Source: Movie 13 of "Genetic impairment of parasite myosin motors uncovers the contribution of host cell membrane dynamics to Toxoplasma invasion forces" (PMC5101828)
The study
The authors film Toxoplasma gondii tachyzoites (the invasive stage, also called zoites) that have or lack particular myosin motors as they interact with several types of cultured non-phagocytic mammalian cells, and ask what the parasite and the host cell each contribute to entry.

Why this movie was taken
It is one of the live recordings of single encounters between a parasite and a host cell. The parasite is a ΔMyoA tachyzoite, genetically deficient for myosin A; the host is a human brain microvascular endothelial cell (HBMEC). It is a single grey panel of transmitted light (differential interference contrast, DIC), with no fluorescent marker shown. The printed clock (min:s) runs from 00:00.000 to 12:32.354 over 372 frames, so about 2 s per frame on average. Scale bar 5 µm. The frames do not label which parasite is the one followed, nor the host cell's edge.

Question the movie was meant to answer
How do the shape and position of a ΔMyoA tachyzoite change over time during its encounter with an endothelial cell, and what is the outcome?

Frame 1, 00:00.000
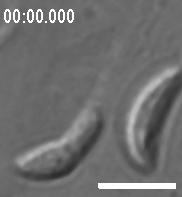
Two *Toxoplasma* tachyzoites lie against what is presumably the thin, spread part of an endothelial cell, whose borders cannot be traced here. A tachyzoite normally enters tip first: apical organelles discharge, RON proteins are inserted into the host membrane and bind parasite AMA1, and this ring-like junction anchors to host cortical actin. MyoA, held in the glideosome beneath the parasite's plasma membrane, then pulls on actin coupled to surface adhesins, driving the zoite through the ring into a vacuole formed from host membrane, usually within tens of seconds. Without MyoA, entry is known to be much rarer and slower, so this encounter tests what residual parasite motors or host membrane activity can achieve.

The complete zoite, about 6–7 µm long, is bent, with a wider, sharply contrasted half and a narrower half whose end fades into its surroundings. An indentation on its concave side separates the two. This could mean the narrow half is already inserted through a junction at the indentation, but a bent parasite lying partly out of focus would look similar. The neighbour is a smooth, strongly refractile crescent without constriction, probably still extracellular. A still frame cannot settle either position; movement relative to the indentation will be informative.

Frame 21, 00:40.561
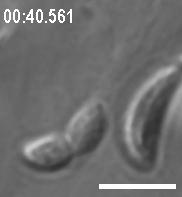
The followed zoite is now tightly pinched around its waist, most simply read as its body passing through a junction ring in the host membrane. The indentation, at first only on the concave side, cuts in from both sides by about 14 s. The more contrasted half, probably still outside, then shortens and rounds as its free end moves roughly 0.8 µm toward the pinch, mostly before about 20 s. The fainter half, probably inside, widens into an oval while its far tip barely moves. This suggests that contents shift across the constriction in a brief advance that then slows, and it weakens the bent, out-of-focus explanation.

The force is unresolved. A residual parasite motor such as MyoC could pull on the anchored ring, or host cortical actin and membrane could squeeze or push the zoite. A short fringe beside the pinch at 14–20 s could be host membrane, but DIC cannot identify it. The neighbour keeps its unconstricted crescent.

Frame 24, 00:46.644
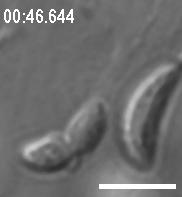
Entry makes no measurable progress over these 6 s, while a small membrane protrusion appears at the pinch. The free end of the more contrasted half and the far tip of the fainter half both stay essentially in place, so the zoite is held at its waist with little or no net passage, continuing the earlier slowdown.

Beside the waist, on its convex side, a thin loop about 1 µm long is distinct by about 44.6 s and still there at 46.6 s. It is probably a host ruffle or fold, pushed out by cortical actin assembling around the junction. Its position and its resemblance to the earlier fringe fit repeated host membrane activity at the entry site, but a bleb or shed membrane from the parasite would look similar in DIC. The notch on that side now looks shallower, perhaps because the loop overlaps it, so this need not mean the junction has relaxed. Whether the protrusion helps, hinders or merely accompanies entry is still open.

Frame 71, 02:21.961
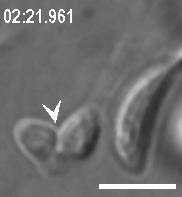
The host cell now seems to be wrapping membrane around the half of the zoite still outside, while the zoite stays gripped at its waist, where the authors' arrowhead marks the presumed junction. The protrusion beside the waist lengthens to about 1.5 µm by 01:33, then gives way to a broader fold. By 01:49 the outer half has a smooth rim separated from its darker body, and by 02:21 this rim is wider and tapers toward the fold. Probably, actin-driven host ruffles are spreading into a cup, as in macropinocytosis.

The outer half shortens slightly by 01:19 and swings about the pinch, but a substantial body remains on each side. Membrane advance has therefore outpaced passage through the ring. Pushing by the host could contribute to the swing, as could residual parasite motility.

The rim's continuity with the fold makes host membrane likelier than the parasite bleb considered earlier. Swelling of the parasite's surface or a refractive halo remains possible, and closure of the cup cannot be seen.

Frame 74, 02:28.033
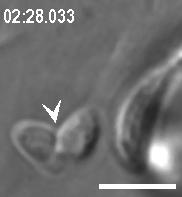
The host cell and zoite remain in a stalled, gripped state: neither half passes measurably through the presumed junction in these 6 s, and the waist stays narrow at the same place. The membrane enclosing one half remains continuous with the fold beside the waist. Its far edge moves about 0.2 µm away from the pinch, but the body within appears to shift with it, so this is as likely a slight displacement or stretching as cup growth. It does show that the enclosed half is not being drawn toward the ring now.

The rim's persistence as a smooth envelope argues against a momentary refractive halo. A host cup around the outer half remains the simpler reading, since that half was the sharply contrasted one at the start. It now has weaker relief than the other half, however, as material covered by host cytoplasm would, so the envelope could instead be a loose nascent vacuole around an inserted part. Whether host actin is driving a wrapping cup is unproven. The neighbouring zoite stays in place without a constriction as a bright, unidentified object moves in alongside it, obscuring its border.

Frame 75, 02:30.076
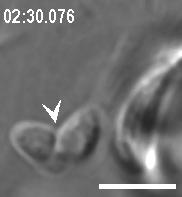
The followed zoite stays stalled at the presumed junction over these 2 s: its waist remains narrow at the same place, and neither half lengthens or shortens measurably. The smooth envelope still surrounds the lower-relief half and runs into the fold beside the waist. The envelope's outer edge shifts by less than 0.1 µm, too little to count as cup growth or a pull toward the ring. A hold this steady fits a zoite anchored at its waist with little net force, but it cannot separate a weak residual motor from balanced host and parasite forces.

The rapid change is confined to the neighbour, where the bright object narrows and the internal contrast rearranges. This is probably a refractile body moving or passing through focus, not evidence of entry. The neighbour's curved border runs over 8 µm to the edge of the field, so a second body may overlap its far end, but its crescent form still fits a tachyzoite.

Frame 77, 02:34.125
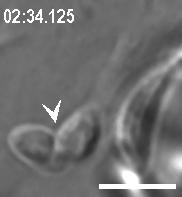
The followed zoite remains stalled at the presumed junction: over these 4 s its waist stays narrow beside the arrowhead, and the sharper half keeps its length and position, so there is no measurable passage through the ring. The envelope around the other half leans slightly, its upper rim sinking by about 0.2 µm and its far end moving outward by about 0.1 µm, while its lower margin and the fold by the waist hold still. The body inside seems to settle with it. That fits a small pivot or flattening about an anchored waist, from weak parasite motility or host membrane tension, and shows neither cup growth nor inward pull.

The neighbour is the active element: its refractile spot travels about 1.8 µm along its border, at roughly 0.5 µm/s, so movement is now likelier than a focus change alone. Its outline resolves into a tapered crescent with two edges, as expected of a zoite, though its size and cropped end leave some doubt. It does not visibly disturb the gripped zoite.

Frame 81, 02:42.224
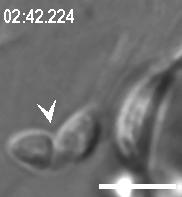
The half inside the envelope keeps pivoting about the anchored waist, while passage through the presumed junction remains stalled. Over 8 s its upper rim sinks steadily by about 0.3 µm, extending the earlier lean and opening the notch beside the arrowhead. The opposite half keeps its tip and length, so no body is visibly transferred across the waist.

The body within the envelope also settles toward the lower margin, which barely moves. The clear space there narrows, so the membrane now fits more closely around the zoite. Host cortical tension could be drawing a loose cup or nascent vacuole tight, or the zoite could be shifting inside it by residual motility; a slight tilt in DIC would look similar. None of these shows that the envelope has sealed.

The neighbour changes contrast rapidly and resolves into a crescent with a tapered lower end, separate from the refractile body. Its clearest portion spans roughly 6–7 µm, which strengthens the case for a tachyzoite, but no constriction suggests it is entering.

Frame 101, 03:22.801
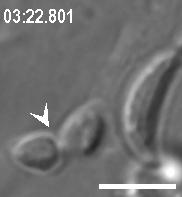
The zoite remains trapped at the presumed junction, with about 40 s passing and no measurable transfer of body through the ring: the waist stays narrow and neither half shortens. The lean of the enclosed half levels off by about 03:00, so it looks like a brief adjustment about the anchor rather than the start of entry. From about 02:54 the sharper half instead creeps about 0.4 µm along its own axis, tip first, while the host surface texture around it stays within 0.1 µm. The enclosed half follows by about 0.3 µm, so the pinched zoite is beginning to travel as a unit, by weak residual motility or on moving host cortex.

The membrane also changes. The fold that ran beneath the waist toward the other half now curves up around the waist-facing end of the enclosed half, clear from about 02:56 and still present at 03:22. Host membrane probably hugs that half on nearly all visible sides, as either a wrapping cup or a nascent vacuole ending at the ring; neither sealing nor host actin activity can be seen.

The neighbour is a smooth crescent of roughly 7 µm without a constriction, so nothing indicates that it is entering. It starts to pull away only in the last few seconds.

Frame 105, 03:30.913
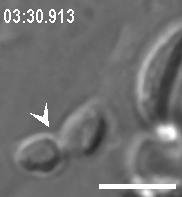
The followed zoite remains anchored and stalled at the presumed junction: its waist is still narrow, and the sharper half keeps its length and moves by less than 0.1 µm. The enclosed half moves about 0.2 µm toward the waist side while the field stays still, leaving its far end blunter and rounder. Residual zoite contraction or tightening of the surrounding membrane could cause this, but the shortening of about 0.1 µm is too small to show passage.

The neighbour moves far more. Its near end retreats about 2 µm in 8 s, fastest around 03:25–03:27, and a refractile body travels alongside while a rounded, rimmed body comes up behind. The crescent moves roughly lengthwise at about 0.25 µm/s, close to the average of about 0.2 µm/s reported for motility bursts of MyoA-deficient tachyzoites (PMC3954763), so residual gliding is plausible. Passive carriage by flow is possible too, since unattached bodies are also moving here. The gripped zoite does not take part, which fits its firm attachment.

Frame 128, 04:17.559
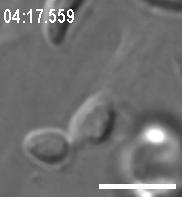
The followed zoite is still stalled at the presumed junction, but zoite and constriction now visibly move together. The whole parasite travels about 0.6 µm, led by the sharper half along its own axis: that half is moving by 03:47, and the enclosed half follows mostly after 03:55. Both keep their lengths and the waist stays narrow. A fixed background streak ahead of the leading tip argues against field drift. The ring is probably carried on mobile host membrane or cortex, pulled by host actin or by residual zoite motility.

The enclosed half changes from a blunt, lobed outline to a tilted oval, and a faint veil becomes clearer along the sharper half, facing the rounded body. The veil could be a host fold reaching the other half. Both changes coincide with small refocusing steps between about 03:53 and 04:07, however, so they need not mean that membrane was rearranged.

The neighbouring crescent leaves the field by about 03:47 without the refractile and rounded bodies, so it moved independently of them, as a gliding or drifting zoite would. A tapered tip then enters nearby; its identity is unclear.

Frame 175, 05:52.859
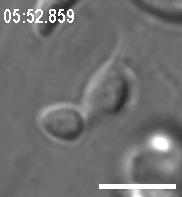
The stalled zoite, still pinched at the presumed junction, now travels across the host cell as one unit. The pair of halves moves about 1.8 µm away from the rounded body, while neither half visibly shortens. The half enclosed earlier lags, then catches up by about 1 µm between 05:04 and 05:24, tilting as it goes, so the waist acts as a flexible hinge. A focus excursion from about 05:06 to 05:28 exaggerates the rims in that spell. The mean speed, about 0.02 µm/s, is well below gliding bursts of MyoA-deficient tachyzoites, about 0.2 µm/s (PMC3954763). Slow drag by host cortex therefore seems somewhat likelier than crawling, but a weak or loaded residual motor would look the same.

The faint streak ahead of the sharper half stays put as that half approaches. Once focus is restored, its tapered tip and the streak form one continuous strand, clear at 05:42–05:52. This could be a host fold, a taut tether or a membrane tunnel running ahead of the inserted tip; such tunnels lie beneath the apex of ΔMyoA zoites in this study's labelled recordings of failed entry. A parasite membrane strand could look similar.

The veil persists as a rim around the sharper half and travels with it. Membrane may therefore surround both halves, and the rims alone do not say which half is inside.

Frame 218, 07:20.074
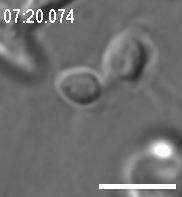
The stalled zoite is still being carried as one unit, probably drawn along the tether by host cortex or membrane, rather than entering. Both halves travel about 2.5 µm further from the rounded body while keeping their lengths, and the waist stays narrow. The tether's far end holds nearly still as the sharper half closes on it. The tether shortens from about 1.5 µm to a stub by 06:51 and is gone by about 07:05.

Movement peaks near 0.05 µm/s at 06:21–06:37 and nearly stops after 07:05, which fits a short host fold or retraction fibre being taken up. A slow residual motor pulling toward a fixed adhesion would look similar.

Once the tether is gone, the sharper half's tapered end rounds out and a broad membrane rim surrounds it. This strengthens the idea that membrane envelops both halves, though sealing cannot be seen. Tapered bodies, possibly other zoites, arrive beside the trailing half only after most of the travel, so they did not cause it.

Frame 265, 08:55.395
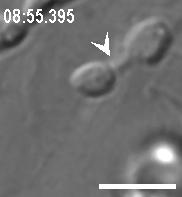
The parasite is now being stretched across the presumed junction, so opposing forces have replaced carriage as one unit. The leading half resumes moving and travels about 1.7 µm, while the trailing half follows by only about 1 µm. From about 08:06 a narrow neck draws out between them, reaching roughly 1.2 µm by 08:55, with the arrowhead at its trailing end. Neither half empties into the other, so this is not clear passage.

The neck is probably zoite body squeezed thin by the ring or surrounding membrane, though a tube of host membrane would look similar. In this study's recording of ΔMyoA entry into a PtK1 cell, a comparable thin neck lies just outside the junction, so by itself the neck does not show failure. Host cortex could be pulling the leading half, or a residual motor could be crawling it forward while the other half stays attached. Pulling continues after the tether has gone, so the tether cannot be the only source of force.

The broad rims of both halves shrink together in a single 2 s step at about 08:14, when the host surface also changes texture. That is refocusing rather than membrane retraction, and a separate thin veil beside the leading half outlasts it by at least 15–20 s. Whether the neck precedes entry, escape or severing remains open.

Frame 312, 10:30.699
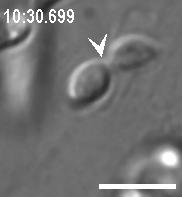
The zoite's stretched state now reverses, and body is probably passing through the presumed junction for the first time since the first minute. Until about 09:44 the leading half elongates and tapers while the neck shortens and the trailing half pivots. The tapered tip then retreats about 1.2 µm by 10:30 toward the trailing half, which barely moves. As the leading half narrows and shortens to 3–3.5 µm, the trailing half grows to about 3.5 µm long and becomes fuller, and the neck collapses into a tight waist beside the arrowhead.

These opposite size changes suggest transfer into the trailing half, although tilt or focus could exaggerate them. The trailing half is the sharply contrasted one taken as outside at the start, so on that assignment the zoite is backing out. Only if its envelope was really a nascent vacuole is this slow entry. Relief leans toward backing out: the trailing half is now smooth and strongly contrasted, while the leading half is faint and granular, as a part covered by host cytoplasm would be. A residual motor, recoil of the stretched neck or host membrane squeezing the leading half could drive the transfer. A pale rim still borders the leading half, so host membrane may surround it.

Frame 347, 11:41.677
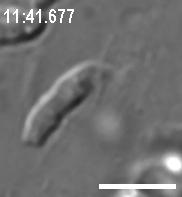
The zoite finally clears the presumed junction: a slow squeeze gives way to a sudden release. Until 11:29 the trailing half lengthens and its far end advances about 1.5 µm, at roughly 0.025 µm/s, while the leading half shrinks and turns lumpy, as if losing contents. This strengthens the case for body transfer. In the next 12 s that end moves another 2.5 µm or so, the waist disappears, and one continuous body about 7 µm long remains.

At 11:33–11:36 the leading half turns clear and hollow within a thin rim, with the blunt dark end of the body standing at its mouth. By 11:37 it has collapsed to a small remnant and thin strands. This looks like a membrane pocket emptied as the zoite pulls out of it. A host fold collapsing behind an entering zoite would look similar, but the body leaves toward the half first taken as outside, so withdrawal is the better fit. In another study, failing tachyzoites likewise disengaged from a host membrane invagination as it was resorbed (PMC4316648).

Such acceleration suggests that the ring yielded, or its anchorage failed, and stored tension recoiled; host squeezing or a residual motor could have supplied the push. The wavy outline and blunt far end could also indicate damage to the zoite.

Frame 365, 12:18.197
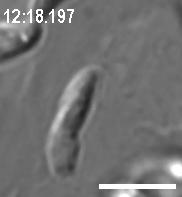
The zoite now settles instead of travelling: the end at the former junction stays within about 0.3 µm of the site, while the rest of the body swings about 20° around it. The far end moves about 1.7 µm in the first 6 s, mostly in a single 2 s step, then slows sharply, with only a small further shift by 12:18. A zoite relaxing about one remaining attachment would do this as tension left by the release dissipates. Residual motility or cortical movement could add to it, but there is no sustained gliding.

During the swing the remnant at the site merges with the zoite's near end, which then appears smooth and tapered, as if its tip had pulled free. Refocusing could contribute. The near end is the more pointed and the far end the blunter; if these are the apical and posterior poles, the apex was the part held in the host, as expected for a zoite that engaged tip first and backed out.

A notch deepens on one side, about 2.5 µm from the far end, and stays at that distance, so it is probably a bend or local deformation rather than a junction travelling along the zoite. The body keeps the strong relief of an extracellular zoite. The pale border beside it could be membrane or a DIC halo, so a closely fitting vacuole cannot be excluded.

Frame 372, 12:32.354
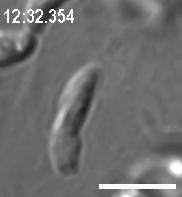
The zoite is now nearly at rest, as expected once the stored tension has dissipated. Over 14 s its far end drifts back by only about 0.3 µm and the end at the former junction by 0.1–0.2 µm, while the body stays continuous and about 7 µm long with no tight waist. The notch keeps its place along the body, supporting a lasting bend or deformation rather than a moving junction. By about 12:26 a slight step appears on the opposite margin, nearer the former junction; it could be a membrane fold or a surface irregularity.

Nearby bodies shift and separate without displacing the zoite, so it probably remains attached, with no sign of gliding.

The outcome is therefore a long stall, stretching and abrupt clearance of the presumed junction after more than 11 min. Wild-type entry takes 20–30 s, and the slowest entry reported for MyoA-deficient zoites took almost 10 min (PMC3954763). The zoite still has about the relief of the extracellular crescent seen earlier, whereas the ΔMyoA zoite that enters in this study's PtK1 recording loses about half of its relief. Together with release away from the emptied pocket, this favours failed entry, with the zoite expelled or withdrawn but still tethered. Internalisation cannot be excluded without a resolved vacuole margin or membrane label, and neither host force nor a residual motor can be singled out as the driver.

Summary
Toxoplasma normally enters by pulling itself through a junction ring anchored to host cortical actin, with MyoA as the main motor. This ΔMyoA zoite was pinched at its waist within about 14 s and advanced briefly, until about 20 s, before stalling. By 02:21 a smooth membrane, probably host, surrounded the half taken as outside (frame 02:28). Zoite and constriction began to creep together after about 02:54 and travelled several micrometres by 07:05, probably carried by host membrane or cortex, or driven by a weak residual motor. By 08:55 the halves were pulled apart, joined by a neck about 1.2 µm long. The neck then collapsed, and from about 09:44 body apparently passed into the trailing half, the one taken as outside, slowly at first and then abruptly after 11:29. The other half was left as a clear, hollow pocket at 11:33–11:36 and collapsed, leaving one unpinched zoite by 11:41.

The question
The movie answers this partly. The shape sequence is clear: a bent zoite (00:00), a pinched one (02:28, 03:30), a dumbbell with a drawn-out neck (08:55), then a continuous body about 7 µm long, slightly notched and nearly at rest (12:32). Its position also changes, by several micrometres before release, with the constriction moving along.

The outcome is less certain, but failed entry is favoured. The half inserted first emptied and collapsed, the zoite recoiled toward the opposite side, its more pointed end stayed at the site, and it kept the strong DIC relief of an extracellular zoite. Against this, the study's PtK1 recording of successful entry passes through similar pinched and dumbbell shapes, though there the zoite's relief fell by about half. No vacuole margin is resolved here, so internalisation remains possible. The force cannot be assigned to host or parasite.

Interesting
1. The constriction moved with the stalled zoite while the host surface texture stayed still. The junction may be mobile on host cortex, or a residual motor may drag both; MyoC is known to spread along the pellicle when MyoA is removed and to account for residual invasion (PMC4231161). I am fairly sure of the joint movement, unsure of its cause. Tagged RON2 with host LifeAct, plus a ΔMyoA/ΔMyoC zoite, would help separate these.

2. A thin strand ran on from the leading tip, clearly continuous by 05:42–05:52, and shortened and vanished by about 07:05 as the zoite closed on it. It could be a host retraction fibre, a membrane tunnel ahead of the apex like those in the study's labelled failed entries, or a parasite membrane tether. Confidence is low; differently labelled host and parasite membranes, with laser cutting of the strand, would test its origin and tension.

3. Slow squeezing ended in abrupt release beside a collapsing pocket, suggesting that stored tension was freed when the ring or its anchorage yielded. Failing tachyzoites in another study also withdrew as the host invagination was resorbed, which its authors linked to poor junction anchorage (PMC4316648). Confidence is moderate for the acceleration and withdrawal, low for the mechanism. Imaging RON2 and host actin at release, with acute actin or myosin II inhibition, would test it; staining surface SAG1 before permeabilisation would show whether the zoite ended outside.

